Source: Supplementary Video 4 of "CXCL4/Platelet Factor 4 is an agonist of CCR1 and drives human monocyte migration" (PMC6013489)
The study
The authors ask whether the platelet chemokine CXCL4 acts on human monocytes and the monocytic line THP-1, and through which receptor, using migration, calcium, receptor endocytosis and antagonist assays.

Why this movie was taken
To watch freshly isolated human monocytes directly in a TAXIScan device, a horizontal microchannel 5 µm deep. Cells are aligned at one end of a terrace and chemokine (1 µl of 20 µM CXCL4) is added at the other end, 260 µm away; companion movies use CCL2 or no stimulus. Transmitted-light, unlabelled cells, single panel, 37 °C. In the first frame cells lie along the upper edge. One image per minute for about 2 h; printed clock 00:00'00 to 01:59'00. Scale bar 100 µm. The paper does not name the regular rectangular outlines.

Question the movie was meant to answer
Do the cells move when exposed to a CXCL4 gradient, and if so, how fast, in what direction and with what shape?

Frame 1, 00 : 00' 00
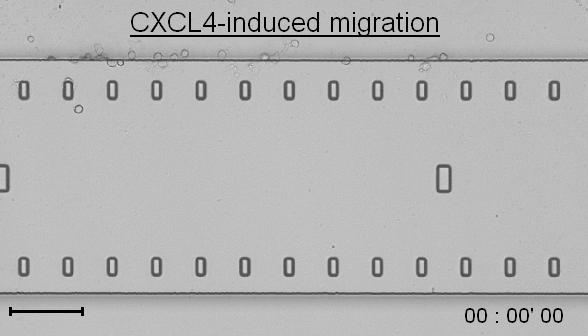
Human blood monocytes, most likely freshly isolated, are waiting at the entrance to a space barely 5 µm high, less than half their apparent diameter of roughly 10-12 µm, so any cell that goes in must flatten. Monocytes normally leave blood and crawl into tissue by reading chemokine gradients. In well-studied cases, receptors of the G-protein-coupled class bias actin assembly toward the higher concentration, pushing out a front while myosin contraction retracts the rear. CXCL4, released by activated platelets, could recruit monocytes to sites of clotting or injury, but its receptor on these cells is what the study is asking about. Here it diffuses from the far edge of the terrace, so directed cells should cross toward that side; the regular rectangles are probably fixed parts of the chamber.

At time zero the population is essentially unpolarized. Most cells are round and collected along the starting edge, some clumped, with no clear leading front or trailing tail. A few paler, broader outlines just inside the edge are probably cells already squeezed under the roof. One round cell sits farther in, beyond the first row of rectangles, probably carried there during loading, and should not be counted as a responder. The rest of the terrace is almost empty, giving a clean baseline.

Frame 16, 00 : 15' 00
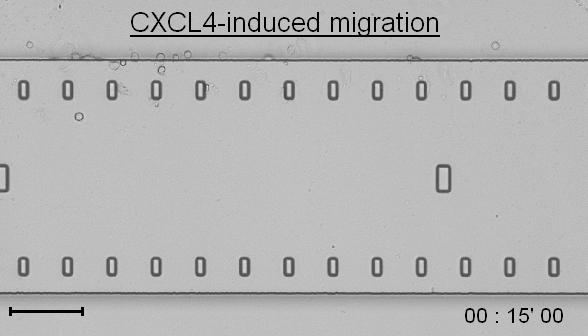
The monocytes have begun to crawl inside the gap, but they do not yet show a shared direction. The clearest one starts at the second post of the first row, already inside at time zero. Pale and flattened with a ragged, changing outline, it moves deeper for about 8 minutes, then turns sideways past the third post's lower end. A similar cell beside that post at 15 minutes is probably the same one doubling back. Its pace of roughly 5-10 µm/min fits amoeboid crawling, probably by actin protrusion with weak adhesion.

A few other pale cells have reached the first row. A very faint, spread one has slipped past the first post to lie 15-20 µm beyond it, about as deep as the clear crawler got, and another is emerging under the fourth; many cells stay round at the entrance. CXCL4 could plausibly diffuse this far within minutes, yet confinement or basal motility would explain this wandering equally well.

The round cell farther in moved about 10 µm deeper as the crawler touched it, then stopped; it was probably pushed, which supports discounting it.

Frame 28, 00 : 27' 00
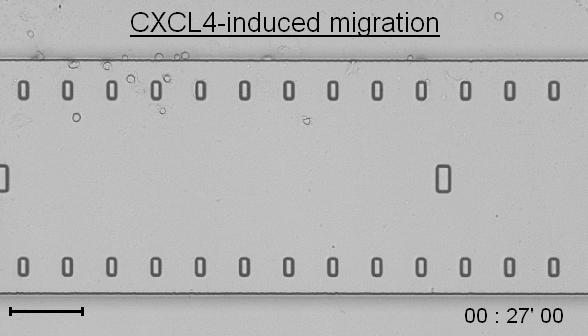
More monocytes are now entering the gap, but in short, halting bouts. Two cells that started near the edge crawled irregularly and flattened to reach the first row beside the fourth post. One then rounded up and has stayed nearly in place for about 4 minutes. The cell under that post spread into a pale, broad sheet, then became compact again only about 10 µm deeper. Actin-driven spreading probably alternates with cortical myosin contraction, without a stable front-rear axis.

The deepest clear crawler emerged below the seventh post at about 19 minutes, flattened, and rounded up about 20 µm deeper by 27 minutes, having drifted as far sideways. That net pace, 3-4 µm/min, leaves it only about a quarter of the way across.

A pale, elongated cell near the discounted round one moved mainly sideways, and another appears to have backed toward the entrance. Inward spread is therefore real but modest. Since all start at one edge, random crawling would also carry some inward, so chemotaxis to CXCL4 remains unproven.

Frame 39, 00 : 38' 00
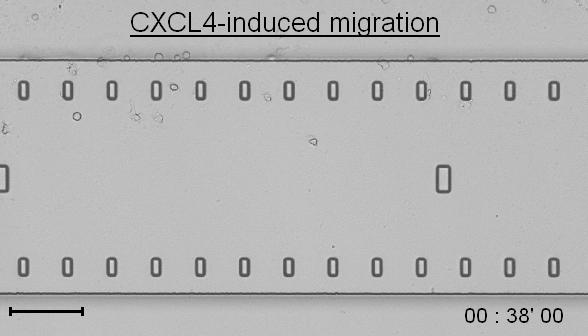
Some monocytes are now showing more persistence, but the population still lacks a common heading. The deepest crawler advances in most minutes, flattened except for brief compactions, gains about 30 µm in all and ends compact about a third of the way across. A cell that passed between the third and fourth posts gains a similar distance, ending with a thin process trailing toward the entrance; its rear is probably still attached while the front pulls ahead. Both net about 3 µm/min, while the discounted round cell barely moves, which argues against bulk flow carrying them.

Other cells contradict a uniform pull. One beside the third post reverses and returns to the entrance, another crawls about 40 µm along the edge, and the cell below the fourth post repeatedly spreads and rounds for only about 10 µm gained. Their motility machinery is clearly working, so weak or unevenly sensed guidance is possible, but so is random motility with short-term persistence.

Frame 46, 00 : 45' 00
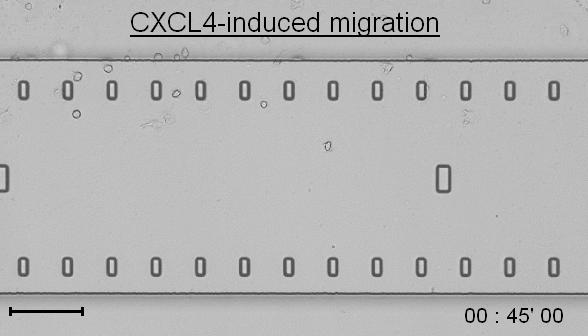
The monocytes keep moving, but mostly sideways or in small inward steps, so the persistence seen earlier has not become a sustained run. The deepest crawler flattens for about three minutes, then compacts, having moved roughly 20 µm sideways but only about 6 µm deeper. The cell that passed between the third and fourth posts spreads, re-forms a front and pulls a thin tail behind it, now travelling mainly along the terrace toward its neighbour. It has probably rebuilt its front-rear axis in a new direction, with myosin drawing in a rear that is still attached.

Others gain ground: the cell below the eleventh post moves about 20 µm deeper, and those near the second, fourth and sixth posts about 10 µm. Another squeezes in from the edge between the second and third posts and rounds up, while one at the far left seems to drift back toward the entrance. Inward bias is possible but weak; a CXCL4 gradient too shallow or poorly sensed to orient these cells, or undirected crawling, would fit equally.

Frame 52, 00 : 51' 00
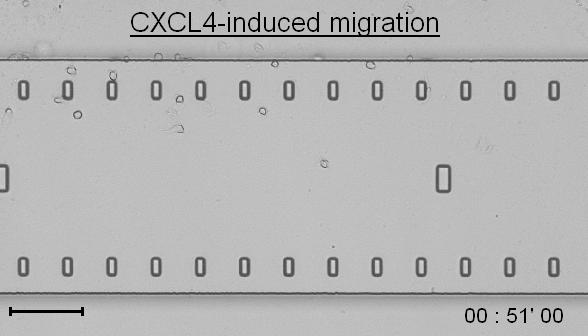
The two deepest monocytes now resume clear inward runs, so the sideways phase was a pause or turn rather than loss of motility. The leading cell flattens, gains about 25 µm and compacts at 51 minutes, a little over two-fifths of the way across. The cell below the eleventh post stays broadly spread and moves faster, about 35 µm deeper and 25 µm sideways (roughly 7 µm/min), so its front is probably outpacing any contraction that would round it up.

Several cells closer to the entrance gain only about 10 µm. One of them stalls against the third post, the cell near the top of the second slips back, and the one above the ninth crawls sideways. One of the two neighbouring crawlers ends compact with a trailing tail; the other becomes too faint to follow.

More inward than outward steps strengthen the case for a bias, but the leaders are a self-selected few, and persistent random crawling could produce them without sensing CXCL4.

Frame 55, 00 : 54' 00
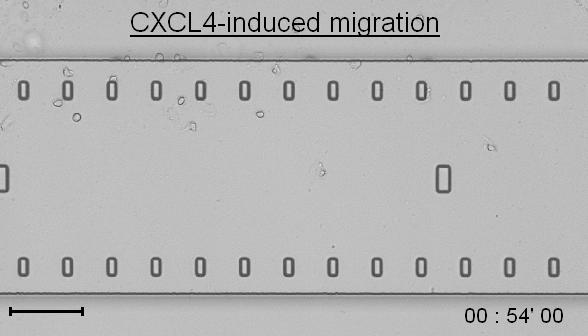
The two leading monocytes have left their fast inward phase, so even the most persistent cells advance in bursts. The cell below the eleventh post, broadly spread and quickest before, becomes elongated and then compacts with a short tail, gaining only a few micrometres in depth and about 10 µm sideways. Cortical contraction has probably caught up with its front. The deepest cell does the reverse, flattening from a compact shape into a pale sheet around a denser body, yet gains only about 8 µm. Spreading alone therefore does not mean travel.

The far-left cell spreads and moves roughly 15 µm deeper, but the tailed crawler travels about 15 µm sideways, with its faint neighbour visible again behind it. A cell at the entrance flattens and shifts along the edge. Below the sixth post, another flattens and rounds up almost in place.

These unsynchronized cycles show active motility; headings remain mixed, so this interval adds little evidence for orientation by CXCL4.

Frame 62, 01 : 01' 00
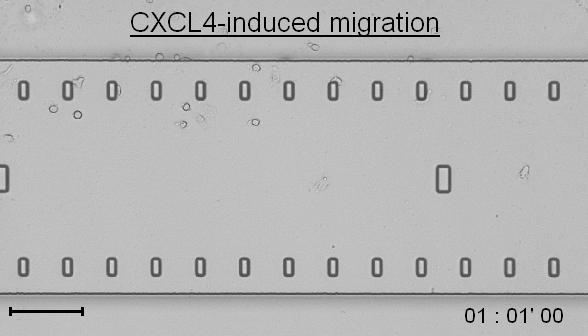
The two leading monocytes resume inward travel, and the population now shows its most consistent inward shift so far. The cell that began below the eleventh post fans out broadly, travels in this flattened state, compacts at 60 minutes, then elongates. It gains about 35 µm in depth but about 45 µm sideways (roughly 8 µm/min), so it is persistent without aiming straight at the source. The deepest monocyte gains about 20 µm, reaching roughly halfway; it compacts at 58 minutes, pauses, then extends a pale sheet ahead of a small dense body, probably new actin protrusion preceding retraction of the rear.

Behind them, one monocyte squeezes in past the entrance near the sixth post, another crawls diagonally to the eighth, and those at the second and third posts and the far left gain about 15 µm each. The tailed crawler and its neighbour remain hard to tell apart, with little net advance.

This strengthens the case for an inward bias, but spread from a crowded edge could still contribute, and varied headings argue against tight steering by CXCL4.

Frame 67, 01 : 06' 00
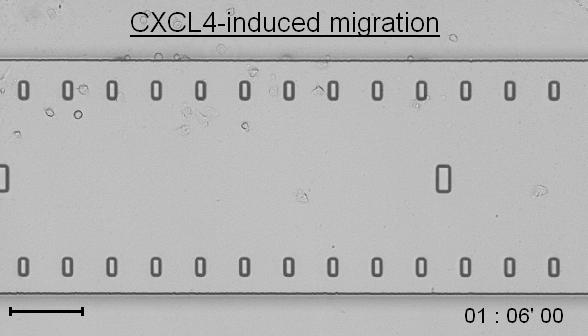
The two leading monocytes keep going deeper, now past the middle of the terrace, but they drift sideways in opposite directions. The deepest travels steadily at about 6 µm/min, gaining roughly 17 µm in depth and 25 µm sideways. The other moves mostly sideways, fans into a broad crescent at 65 minutes, then compacts about 25 µm deeper overall, with most of that gain in the last two minutes. Its front was probably a wide lamella, drawn forward when its rear contracted. Their divergence argues further against flow.

Near the entrance, monocytes round the eighth post, leave the tenth and pass between the sixth and seventh, each about 15 µm deeper. The two below the fourth and fifth posts spread, compact and spread almost in step for under 10 µm of gain, perhaps by chance; a nearby cell stays compact, so this is not a focus change. The far-left cell slips back slightly.

Among about ten cells already inside the terrace, seven gain depth and one loses it, with sideways steps evenly split. That favours an inward bias over unbiased crawling, though headings this loose cannot show that CXCL4 causes it.

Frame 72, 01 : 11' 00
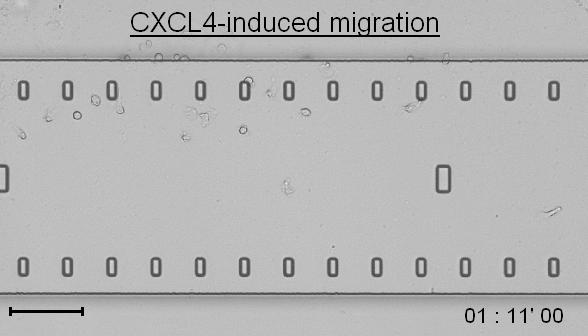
The leading monocytes now split: one advances while the other turns back. The cell that began below the eleventh post gains about 25 µm by 69 minutes as it narrows into an elongated, polarized shape, then turns sideways with little further gain, now the deepest at roughly two-thirds across. The former leader compacts by 68 minutes and crawls about 15 µm back toward the entrance, plus 20 µm sideways. It then re-spreads and begins edging inward, so it has probably lost one front and built another rather than been passively displaced.

Nearer the entrance, the cell beside the eighth post runs about 30 µm deeper at 6-7 µm/min, while those near the second and sixth posts gain about 15 µm. The tenth-post cell stretches sideways, and a newcomer lingers just inside the edge. The discounted round cell stays put.

The population still shifts inward, with more cells gaining depth than losing it, but the leader's sustained reversal argues against tight CXCL4 steering; a weak bias of unknown cause fits best.

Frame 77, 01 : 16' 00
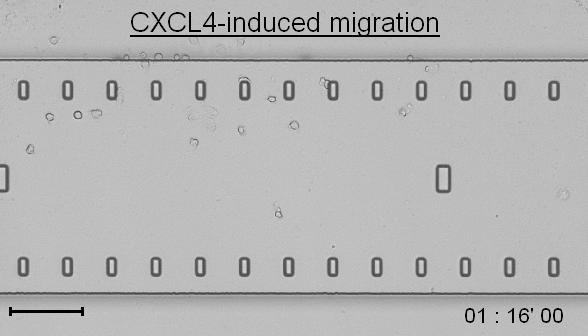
The two deepest monocytes swap roles: the one that had turned back now runs inward, while the leader retreats. The former leader goes deeper every minute, gaining about 35 µm at roughly 7 µm/min as it alternates between a pale sheet and a compact body, so contraction now delivers travel rather than stalling it. It reaches about two-thirds across. The cell that began below the eleventh post first compacts and barely moves, then elongates, spreads into a pale disc and ends more than 20 µm closer to the entrance. It has probably lost its old front and rebuilt one facing outward.

Behind them, the far-left cell and two others gain about 20 µm, a newcomer squeezes in, and one reaches the eighth post. Another backs toward the third post, and the sixth-post cell is curved over that post, probably obstructed.

Both leaders have now reversed, so any steering by CXCL4 is loose. Inward steps still outnumber outward ones by more than two to one among cells already inside the terrace, which unbiased crawling from the edge does not readily explain.

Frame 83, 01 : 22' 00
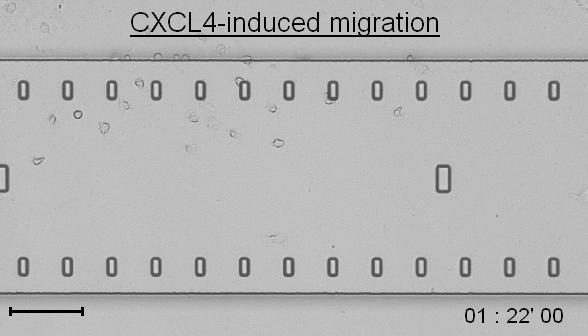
The leading monocyte shows its clearest front-rear polarity yet, then makes another inward run. It first broadens a front toward the far side while a narrow tail, directed at the entrance, stays stretched out for about two minutes with little net advance. Once the tail shortens, the body moves about 25 µm in three minutes and flattens again roughly three-quarters of the way across. A still-adherent rear probably held it back until myosin contraction and detachment released it.

The other leader backs up only about 10 µm more, then turns and crawls about 25 µm sideways, regaining the lost depth and elongating as it reaches the edge of the field.

Behind them, a newcomer travels about 30 µm into the first row, and cells work free of the third and eighth posts. Several others gain 15-25 µm, while the sixth-post cell remains held up. The pair below the fifth post cycles between spread and compact almost in place.

With few reversals here, inward bias gains support, but differing headings still do not establish CXCL4 sensing without the unstimulated comparison.

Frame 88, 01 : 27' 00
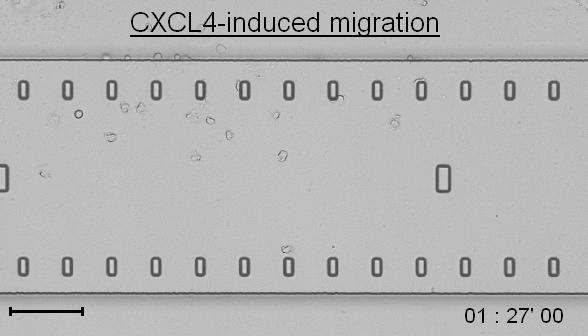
The monocytes continue inward in spread-and-contract cycles, and no tracked cell clearly retreats this time. The leader reaches the top of the far post row, about four-fifths across, but more slowly than in its last run (4-5 µm/min), with as much sideways as inward travel. It compacts, spreads and compacts again, so contraction probably keeps drawing the body after new protrusions. The other former leader crawls out of the field, so later counts will omit this sideways mover.

The newcomer between the third and fourth posts makes the largest gain, about 30 µm: it thins, flattens, then compacts. The cell below the seventh post extends a narrow process deeper, and its body follows for nearly 20 µm. The far-left cell gains similarly, alternating between pale and compact almost every minute. Another spreads across the tenth post, probably obstructed, while the group below the fifth post hardly advances.

Inward bias strengthens modestly, but outward spread from the starting edge remains an alternative to CXCL4 sensing.

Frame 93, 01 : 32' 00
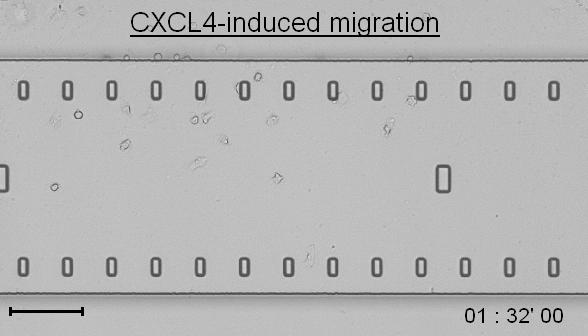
The leading monocyte turns mainly sideways around the seventh far-row post, so its slow progress may partly be an obstacle detour. It shifts about 30 µm along the terrace but only 10 µm deeper, spreading into a pale sheet beyond the post and pausing in the final minute.

The cell below the seventh entrance-side post makes the clearest inward run, about 30 µm (6 µm/min). It becomes lobed, then stretches a broad front deeper with a narrow tail toward the entrance, and compacts around the front, probably as myosin retracts the rear. The cell draped over the tenth post gets past it, gaining about 25 µm, and the far-left cell gains nearly 20 µm. Others gain roughly 10 µm or less; one beside the sixth post stays rounded.

The pair below the fifth post now spreads and compacts out of step with almost no net movement, suggesting that each cell's cycle is independent. No tracked cell clearly retreats, but unequal runs and sideways turns still leave CXCL4 steering unproven.

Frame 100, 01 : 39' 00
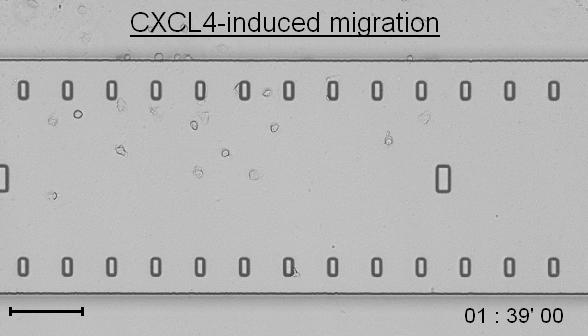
The monocytes still shift inward overall, but both recent front-runners have turned, and clear retreats return. The leader fans out and gains about 25 µm by 96 minutes, then turns sideways, reversing its earlier sideways heading, and ends against the lower end of the seventh far-row post. It is about nine-tenths across, so contact with the post may now be guiding it as much as any gradient. The cell that made the last inward run goes only slightly deeper, then crawls over 30 µm sideways and slips back about 10 µm.

Near the entrance, one cell squeezes between the sixth and seventh posts and another leaves the tenth, each gaining 20-25 µm; the cell beside the eighth post backs around it by a similar distance. A compact cell deeper in gains nearly 20 µm in repeated spread-and-round cycles, and another ends with a tail trailing toward the entrance, probably its adherent rear.

The reversals have no shared trigger, so they fit weak, intermittently read guidance. Even with them, ten of about fifteen cells inside the terrace gain depth and only two lose it, more one-sided than random crawling should be.

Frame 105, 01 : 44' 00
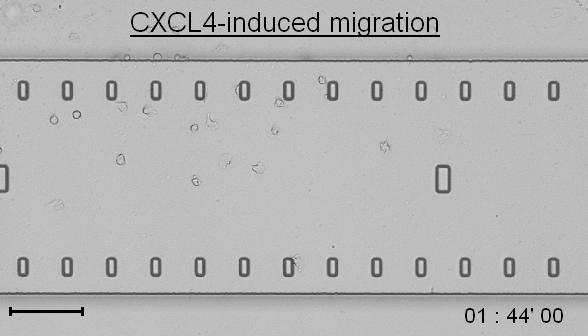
Most of the monocytes are now gaining ground only in small inward steps, and the front-runner has stalled. It remains pressed beside the seventh far-row post, changing shape from minute to minute and ending 10-15 µm back toward the entrance. Its protrusive machinery is still working, but contact with the post is probably limiting travel.

The best run comes from the pale cell below the tenth entrance-side post. It stays flattened and moves about 25 µm sideways and 20 µm deeper, roughly 6 µm/min, so a monocyte need not compact visibly to advance.

Four cells in the middle third, including the far-left one, each gain about 10-12 µm, but a neighbour among them slips back nearly as far after spreading. The cell at the eighth post rounds up over its entrance-facing end and shifts to the other side, while the pair below the fifth still hardly travels.

Inward bias persists, but slow and loosely oriented. The excess of inward over outward steps weighs against unbiased crawling; what produces it, CXCL4 or something else, is not shown here.

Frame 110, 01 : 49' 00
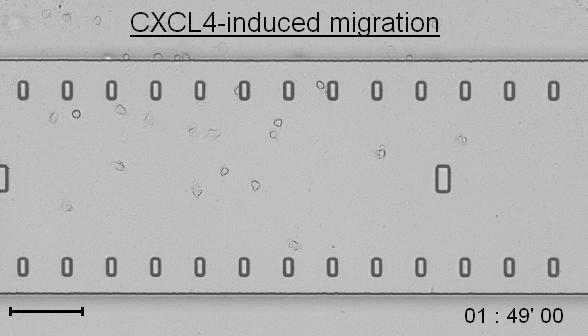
Guidance near the far side still fails to hold the leading monocyte, which gives back the ground it gained around the seventh far-row post. It works over the post's entrance-facing end, rounds up there at 107 minutes, then flattens free of it, ending about 25 µm back at roughly four-fifths across. Such a retreat shows a mobile cell repolarizing, so the post was not simply trapping it.

Behind it, inward movement continues. The cell below the seventh entrance-side post gains nearly 30 µm at a steady 5-6 µm/min while alternately spreading and compacting, catching up with a neighbour that barely advances. The rightmost middle-third cell gains over 20 µm, the others about 10 µm. One of the long-stalled pair below the fifth post finally moves, drawing out a tail toward the entrance and gaining 15-20 µm; its partner hardly travels. The far-left cell and the one below the tenth post go mainly sideways.

Most cells drift inward, but the leader's reversal nearest the source is hard to reconcile with tight CXCL4 steering.

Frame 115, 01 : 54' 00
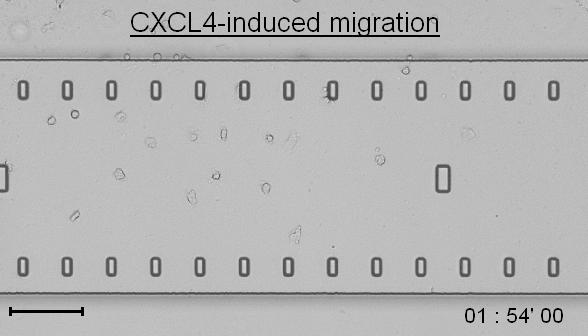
The leading monocyte keeps retreating, while cells nearer the entrance carry the inward movement. The leader first crawls about 15 µm sideways and slightly deeper, but then turns and draws out a ragged, elongated shape as it drops back about 20 µm, to roughly three-quarters across. Two successive withdrawals suggest it has probably repolarized outward rather than stumbled.

The pale cell near the fourth entrance-side post makes the best inward run, a steady 30 µm or so (6-7 µm/min). One of the two cells below the seventh gains over 20 µm and separates from its compact, almost stationary neighbour, so its advance was not shared drift. The far-left cell gains 10-15 µm. Another, deeper in, advances similarly and then gives most of it back. The pale cell below the eleventh post slips back slightly.

A newcomer squeezes in near the tenth post but crawls along the edge and stalls. Motility, including entry, thus persists near two hours, with headings still too mixed to prove CXCL4 steering.

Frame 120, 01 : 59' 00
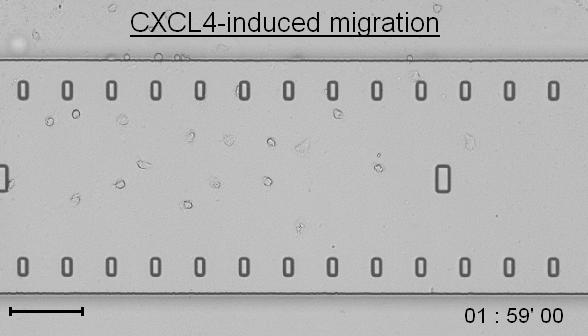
Near two hours the monocytes are still motile and mostly edging inward, but the deepest cells fall back. The leader withdraws another 10 µm or so, flattening until little but a dense centre shows. The deep left-hand cell retreats steadily by about 25 µm, and one in the middle third slips back 10 µm. The pale cell near the fourth entrance-side post extends its run by about 30 µm (6 µm/min). The eighth-post cell finally works free, its body emerging at 117 minutes and ending about 25 µm deeper. Several others gain 10-13 µm; one leaves a small dense body behind, perhaps a shed rear fragment or debris.

Overall, these cells crawl in 5-8 µm/min bursts, spreading and contracting, with a net inward shift, yet I followed none to the far edge. Cells already well inside gained depth about five times as often as they lost it, while sideways steps were far more even, so unbiased dispersal from the entrance fits poorly. About seventeen motile cells end beyond the first row, against about five in the companion unstimulated movie. That fits loose CXCL4 guidance or CXCL4-stimulated entry, but one movie of each cannot prove it.

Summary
Monocytes crawl by pushing out an actin-rich front, and chemokine receptors can bias where it forms. Myosin helps retract the rear, but in other work human monocytes on open surfaces still navigated with ROCK or myosin inhibited (PMC4848558). Neither the molecules nor the gradient is visible here. At 0 min most cells were round and collected at the entrance. By 15 min a few were crawling, without a shared heading. From about 27 min they advanced in unsynchronized bouts, alternating between flat, pale sheets and compact bodies. By 51 min the front-runner was just over two-fifths across. The inward shift was strong around 61 min, though both leaders reversed between 66 and 79 min. One polarized with a stretched tail at 77-78 min and reached about nine-tenths across by 99 min, then fell back to roughly three-quarters by 119 min. Others kept entering, so by the end about seventeen motile cells lay beyond the first row, seven of them past the midpoint. Several stayed round at the edge throughout.

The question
Do they move: clearly yes (compare 0, 51 and 119 min). Speed: bursts of about 5-8 µm/min, but over five minutes cells typically net only about 2 µm/min, and the leader averaged about 3 µm/min inward from 15 to 99 min. These use the printed scale bar, which makes the terrace about 315 µm; if 260 µm is right, speeds are nearly a fifth lower. Shape: changeable, from sheets to compact bodies, with occasional tails (71 and 78 min). Direction: inward but loose. From five minutes after entering the open terrace, 17 of 19 tracked cells netted inward, and inward steps outnumbered outward about five to one while sideways steps were far more even. Unbiased random crawling does not predict that.

In the companion unstimulated movie, most cells stay near the entrance and about five motile ones end beyond the first row, so CXCL4 probably promotes entry. Those few also netted inward, so heading alone is not specific to CXCL4; crowding or other cues could add to it. In the CCL2 movie, probably also monocytes, most cells enter within 20 min and many become elongated with tails toward the entrance, yet remain mostly in the entrance-side half. CXCL4 gives later entry and less stable polarity, but carries some cells deeper. These are single movies, and the files named Video 5 and Video 6 hold the same unstimulated recording, so this is support, not proof. The cells are monocytes with good confidence: about 11 µm when round, much smaller than those in the other CXCL4 movie, presumably THP-1.

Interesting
1. The monocytes repeatedly spread and compact over a few minutes, even neighbours out of step. Human monocytes migrating on open surfaces also alternate between broad sheets and compact shapes, moving like fluttering leaves at about 4 µm/min (PMC4848558). The cycle may therefore be sheets forming and being resorbed, not only myosin contraction. I am confident of the cycling, not the mechanism. Test: image F-actin and myosin with and without ROCK or Arp2/3 inhibitors, varying channel height.

2. The deepest cell retreats after 99 min, and a deep left-hand cell also falls back late. A flattening gradient, receptor desensitization or chance could explain this. Monocytes chasing CCL2 recycle its receptor and stay responsive (PMC3355119); whether this holds for CXCL4 is unknown. Confidence is low, with two cells. Test: track many cells in a maintained, fluorescently calibrated gradient, and in uniform CXCL4.

3. Some cells at the entrance and the round cell beyond the second post hardly move for two hours. They could be a nonresponsive subset, damaged or poorly adherent cells. A similar round cell sits in the unstimulated movie, where it shifted inward early and then stayed fixed, so CXCL4 is not needed for this state. I am sure of the immobility, not the cause. Test: add viability and CD14/CD16 labels, then offer CCL2 to the same cells.

